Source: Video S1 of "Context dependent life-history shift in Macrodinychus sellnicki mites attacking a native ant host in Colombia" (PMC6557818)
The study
The authors excavated nests of the ant Ectatomma sp. 2 (E. ruidum complex) near Cali, opened the cocoons under a stereomicroscope, recorded the mites on each pupa, and examined how attack by one or by several mites relates to the condition of the host.

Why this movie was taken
It is the example of a single attack; a companion video shows a multiple attack. It shows one male pupa, out of its cocoon, that was attacked by a single mite. No stain or fluorescent marker is described; colours are those of the specimen. The whitish structure on the ant leg is the cast skin (exuvia) of the mite's deutonymph stage, left by the adult mite after molting. Single panel; the last frame is a closer view than the first. No clock, frame interval or scale bar is given; male pupae of this ant average about 8 mm long and adult mites about 1 mm.

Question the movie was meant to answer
What is the condition of a host pupa after attack by a single mite?

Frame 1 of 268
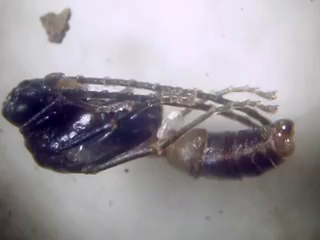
The host is a male Ectatomma pupa, removed from the cocoon in which it would normally turn into a winged adult. Inside a sealed cocoon it cannot feed, so haemolymph and stored reserves must supply the building, hardening and darkening of its adult body. Macrodinychus mites exploit that closed supply: in better-known species the immature mite stays on one pupa, sucks its fluids and ends by killing it (PMC4956750, PMC5639873). The movie asks how much development, and perhaps life, remains after one mite has completed its growth this way.

This male is far along. The head and mesosoma have dark, shiny cuticle, the long segmented antennae and the legs are formed and lie back along the body, and the gaster ends in an amber region, probably the genitalia. Melanisation is uneven, with the front of the gaster and the leg tips still pale; that could be normal late maturation or a cost of lost resources. The body wall shows no gross collapse, which argues against extreme draining.

A whitish, translucent oval lies against a hind leg in the gap between mesosoma and gaster. It is probably the deutonymph's cast skin, so the mite has already moulted to adult and left. One still frame cannot show whether the ant is alive.

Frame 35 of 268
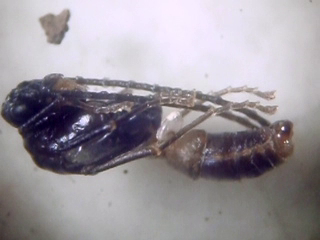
The male rests for most of this stretch and then gives one brief jerk of the hind legs near its end, around frame 30. The nearer hind tibia and tarsus flick away from the gaster and are back almost in place a frame later; the far tarsus shifts with them and settles slightly farther from the gaster. A pale tip between the antennae, probably the other foreleg's tarsus, slips out of sight in the same frame and returns. The trunk, antennae and gaster hold still, so this is not a bump to the specimen. It is probably a short muscle burst, the first hint that the ant is alive, though one twitch of such light limbs is thin evidence. Late pupae of many insects twitch between long rests.

The whitish, translucent oval against the hind leg shifts slightly with that flick, so it is stuck to the leg. At about an eighth of the ant's length it fits a mite about 1 mm long. In a related species, larvae attach under the third coxa, between thorax and gaster, and the nymphs stay anchored where they began (PMC4956750); a mite feeding in this sheltered region would fit that habit, though the skin's position does not show where the mouthparts pierced this host.

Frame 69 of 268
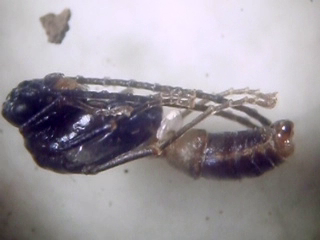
The male now moves several legs, which makes it likely that he is alive after the single attack. The pale hind tarsi over the gaster first jump up and fall back, then draw in toward the body, reach back out and settle closer together. The paired tarsi lying against the antennae slip out of line, and a tarsus beside the mesosoma dips twice, while the mesosoma and gaster stay still. Because the legs move relative to one another and to a resting trunk, a bump to the whole specimen is a poor explanation. A blurred object, probably a tool or hand, passes in front of the ant's rear and lingers near the edge during the larger leg movements. The tarsi do not shift when it crosses them, so contact is not seen, but it could have stirred the air or provoked the ant.

Insect tarsal segments have no muscles of their own; muscles higher in the leg move them, partly through a long tendon to the claws. So the mite probably left enough haemolymph and fuel for some nerves and leg muscles to work. Weak twitches do not show that he could emerge or walk. The exuvia moves only when the nearer hind tibia swings, carried along as an empty skin stuck to that leg would be.

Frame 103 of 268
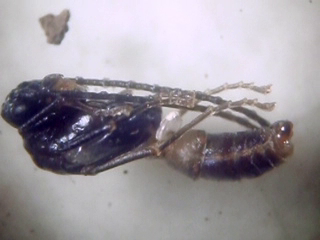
The male's two hind legs now move independently, which strengthens the case that he is alive after the single attack. The far tarsus lifts first, and two frames later the nearer leg swings up beside it, raising its tarsus by nearly half a millimetre if the ant is about 8 mm long. After about nine frames the nearer leg drops back while the far one stays raised, leaving the tarsi spread. An air current would tend to push neighbouring tips the same way, so it is now a weaker explanation, and no blurred object is in view.

The nearer tibia swings too, pivoting at the knee, so this is more than claws or tarsi flexing. In insects, flexor and extensor muscles inside the femur drive that joint; probably the knee folded a little and then straightened, under motor neurons of the thoracic ganglia. The exuvia rides with this tibia and returns with it, so it is stuck to the nearer hind leg. Late in the interval the tarsus beside the mesosoma, probably a foreleg's, makes quick dips of its own after the hind legs have largely settled. One mite therefore seems to have left working nerve and muscle in more than one leg pair. The antennae, trunk and gaster stay still, so this is limited leg movement, not a coordinated effort to right himself or walk.

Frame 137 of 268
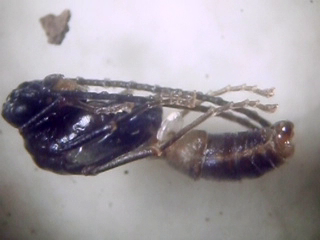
The male quiets but does not stop: his hind legs mostly hold their pose while small twitches continue in several legs. The far hind tarsus sinks slowly by a little, flicks up once for about two frames midway, and drops back. The nearer hind tarsus gives two faint lifts near the end. The slow sinking suggests fading muscle tension, with the leg returning under the elasticity of its joints; in locusts and stick insects, passive joint forces alone can move a leg without fresh motor activity (PMC3739007). The quick flick is better explained by a short contraction, probably in muscles higher in the leg.

The tarsus beside the mesosoma, probably a foreleg's, dips away from the antennae in two groups of small jerks and returns each time to the same pose. Such repeated out-and-back movement fits brief muscle activity better than passive shifting. A pale tip between the antennae, probably the other foreleg's tarsus, also withdraws and reappears more than once. The antennae stay still, and the gaster shows no visible pumping or bending. The picture is still of a living host with small, intermittent leg movements; whether this reflects fluid loss or normal pupal rest remains open.

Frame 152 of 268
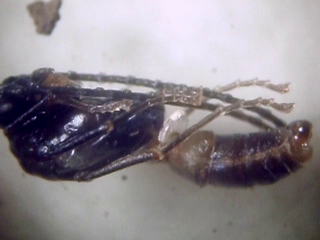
The male's leg muscles keep firing in brief, separate twitches. The tarsus beside the mesosoma, probably a foreleg's, smears twice, about eight frames apart, and each time returns to nearly its earlier position, while the adjoining cuticle stays sharp. That local blur fits quick jerks rather than passive shifting. Between them, the nearer hind tarsus flicks up toward its partner, then drops back over about four frames, faster up than down, as expected if muscle lifts it and joint elasticity helps return it. The far hind tarsus hardly moves meanwhile.

Movement at different times in different legs suggests short bursts from motor circuits in more than one thoracic segment, without the coordination of stepping. Haemolymph loss to the mite could limit him to this, but so could immaturity, since late pupae of many insects twitch before eclosion. The antennae and gaster remain still. The exuvia shifts with the nearer hind leg's flick and comes back with it, a passive load on that leg.

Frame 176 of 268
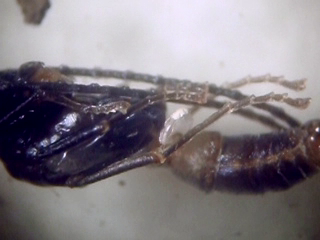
The male's activity has narrowed to the forelegs, where the tarsus beside the mesosoma twitches again and again while the hind legs rest. That tarsus dips about five times, every three to seven frames, and between dips returns to the same pose against a sharp mesosoma; the last dip is still under way at the end. Probably repeated brief contractions higher in the leg move it, and the stretched joints and opposing muscles bring it back. The roughly regular spacing hints at repeated bursts in one small motor circuit, though five events cannot establish a rhythm. A pale tip between the antennae, probably the opposite foreleg's tarsus, also slips in and out of view.

The hind legs make no clear new swing until the nearer one begins to lift faintly in the last frame or two. Activity in the forelegs while others rest supports local motor output rather than a walking pattern.

The gaster neither bends nor visibly pumps, and its wall remains full, so nothing suggests collapse from fluid loss. The ant appears alive, but these twitches cannot tell a weakened host from an immature one. The exuvia stays put, as its leg does.

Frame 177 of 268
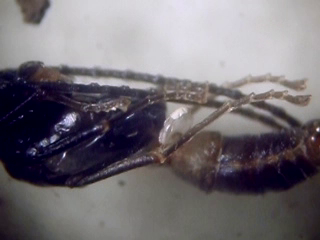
The male makes only a very small leg movement in this single-frame step. The probable foreleg tarsus lifts back toward the antennae, recovering from a dip already under way a frame earlier, while the nearer hind tarsus continues a slight lift of its own. The far hind tarsus, trunk and gaster hold their places. Because the far tarsus stays put, movement of the whole specimen is unlikely, and an air current would have to be quite local. The two legs are probably in different phases, the foreleg returning, perhaps by joint elasticity, and the hind leg still being raised by muscles higher in the limb, so their shared direction is no evidence of a shared burst.

The picture of the host is unchanged: probably alive, with a full body wall and only faint motor activity. Nothing here shows whether the mite weakened him or he is simply not yet ready to emerge.

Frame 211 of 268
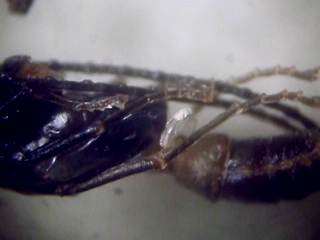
The male's motor bursts continue in separate legs, which strengthens the case for a living host. The nearer hind leg flicks first, lifting its tarsus toward its partner and dropping back within about three frames. The far tarsus then sinks closer to the nearer one and rests there for some eight frames. It next lifts quickly away, wavers and remains raised, leaving a gap wider than the closer view alone can explain, so its muscles probably contracted on their own and held some tension instead of simply recoiling. Near the end the nearer hind leg gives another short, weaker flick.

The probable foreleg tarsus also twitches, with one large dip lasting about four frames and smaller ones before and after, while the mesosoma stays still. The pale tip between the antennae, probably the opposite foreleg's tarsus, is withdrawn at first and then slips in and out of view, so activity reaches a further leg.

The antennae and the visible gaster show no active bending. The exuvia shifts slightly with the nearer hind leg's flicks but not with the far leg's lift, which again places it on the nearer leg. After one mite, the host apparently keeps intermittent control of several legs, though no stepping or attempt to right himself appears.

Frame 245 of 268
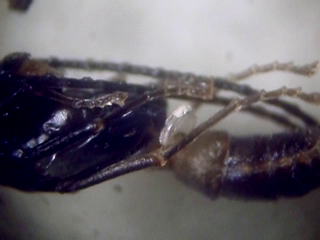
The male fires his strongest far-hind-leg burst yet, with movement in other legs around it. The far hind tarsus rises and draws in toward the body within about three frames, by roughly a third of a millimetre if he is about 8 mm long, stays up for about four more, then falls back almost as quickly. Around its peak, the pale tarsal ends lying across the antennae, probably those of the middle legs, tilt and then return. As the far leg falls, the probable foreleg tarsus dips, holds for about four frames and recovers, then wavers several times. The opposite foreleg's probable tip between the antennae also withdraws late on.

This close timing may mean that excitation is shared between the thoracic ganglia, but independent twitches could overlap by chance. The far leg also passes behind the middle tarsi, so it could push them mechanically. The held lift suggests sustained muscle tension that is then released, with joint elasticity helping the leg down; a slower, smaller rise and fall follows. The nearer hind leg drifts a little and gives one weak flick near the end, so this is still not stepping.

The repeated activity supports a living host with some nerve, muscle and fuel intact after one mite. The visible gaster stays full and shows no bending, and the exuvia hardly moves except with the nearer leg's flick. Whether he could emerge is still unknown.

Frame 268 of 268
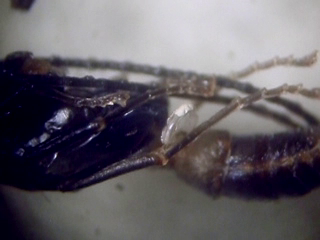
The male ends the movie nearly at rest, after one last foreleg twitch and a slow adjustment of the far hind leg. The probable foreleg tarsus dips sharply early in this stretch and recovers within about two frames, while the opposite foreleg's probable tip withdraws from between the antennae and returns. After that no leg makes a quick stroke. The outer part of the far hind tarsus, which had been sagging, tilts upward early and creeps a little further by the end, while the base of the tarsus stays close to its earlier line. The bend therefore changes within the tarsus itself. Probably tension changes in the long tendon to the claws, pulled by muscles higher in the leg; elastic recoil after the last burst could do the same, so this slow change is weak evidence by itself. The antennae and the visible gaster stay quiet.

Taken with the earlier independent twitches, this leaves a host that is very probably alive, with a full, largely darkened body and intermittent leg control, still carrying on a hind leg what is very probably the exuvia of a mite that completed its growth. One attack thus seems survivable to this stage, but emergence, flight and mating ability remain untested.

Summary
A male *Ectatomma* pupa builds his adult body from a closed store of haemolymph and reserves, and a developing *Macrodinychus* mite draws on that store. In related species the mite kills the pupa it feeds on (PMC4956750, PMC5639873). Here one mite has apparently finished: what is very probably its deutonymph exuvia, about an eighth of the ant's length, is stuck to the nearer hind leg between mesosoma and gaster and moves when that leg moves. With no clock, times are frame numbers.

At frame 1 the male has a full body and largely dark cuticle, but a pale front to the gaster and pale tarsi. He rests until a first hind-leg flick at frame 30. Larger leg movements follow from frame 43, some while a blurred object is in view (frames 41–64). At frames 71–82 the hind legs swing independently, one from the knee. The hind legs then quieten, but the probable foreleg keeps twitching, every three to eight frames between 140 and 176. Hind-leg flicks recur at 142, 181 and 207; the far hind tarsus lifts at 193 and most strongly at 222–227. A last foreleg dip comes at 248, and he is nearly at rest by 268. A pale tip between the antennae, probably the other foreleg's, slips in and out of view throughout. Thoracic motor neurons and leg muscles probably drive these movements. The gaster never visibly bends, and he never steps.

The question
After this single attack the host is very probably alive, well developed and not grossly collapsed, with weak, intermittent control of several legs. The movie answers the question partly. Frames 71–103 give the strongest evidence of life, because the hind legs and then a foreleg move separately against a still trunk with no object in view; frames 140–176 and 181–248 show that activity recurs. The earlier movements at 43–64 are weaker evidence, since the object might have stirred the air or provoked him. Frame 1 shows the full gaster wall and the exuvia; by frame 268 the gaster tip lies outside the closer view. No frame shows the mite feeding. Without an unattacked male of the same age, I cannot tell weakness from immaturity, and the companion movie of a multiple attack keeps its focus on the mites, so it offers no comparison of host movement. One pupa also cannot show how often hosts survive, and emergence, flight and mating were not tested.

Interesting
1. The front of the gaster is pale while the segments behind it are dark, and the exuvia lies close by. In a related species the mite attaches between thorax and gaster and stays there (PMC4956750). Feeding might have slowed tanning locally, or this may be normal pigmentation order. The pattern is clear; a mite effect is a guess. Compare age-matched unattacked males and males with mites at other sites.

2. The legs mostly twitch separately, and the probable foreleg twitches at roughly even spacing for a while. Around frames 221–232 several legs move close together, but the far hind leg may simply push the middle tarsi it passes behind, and the foreleg dips only as that leg falls. I am confident of the separate movements, not of a shared burst. Longer, timed recordings of attacked and unattacked males could test whether such coincidences exceed chance and whether attack reduces activity.

3. I cannot identify a clear wing outline, although a smooth dark area on the flank could be a folded wing. Wings may be hidden, or stunted by lost resources; I am very unsure. Dissection, wing measurements and following males through eclosion would separate these possibilities.

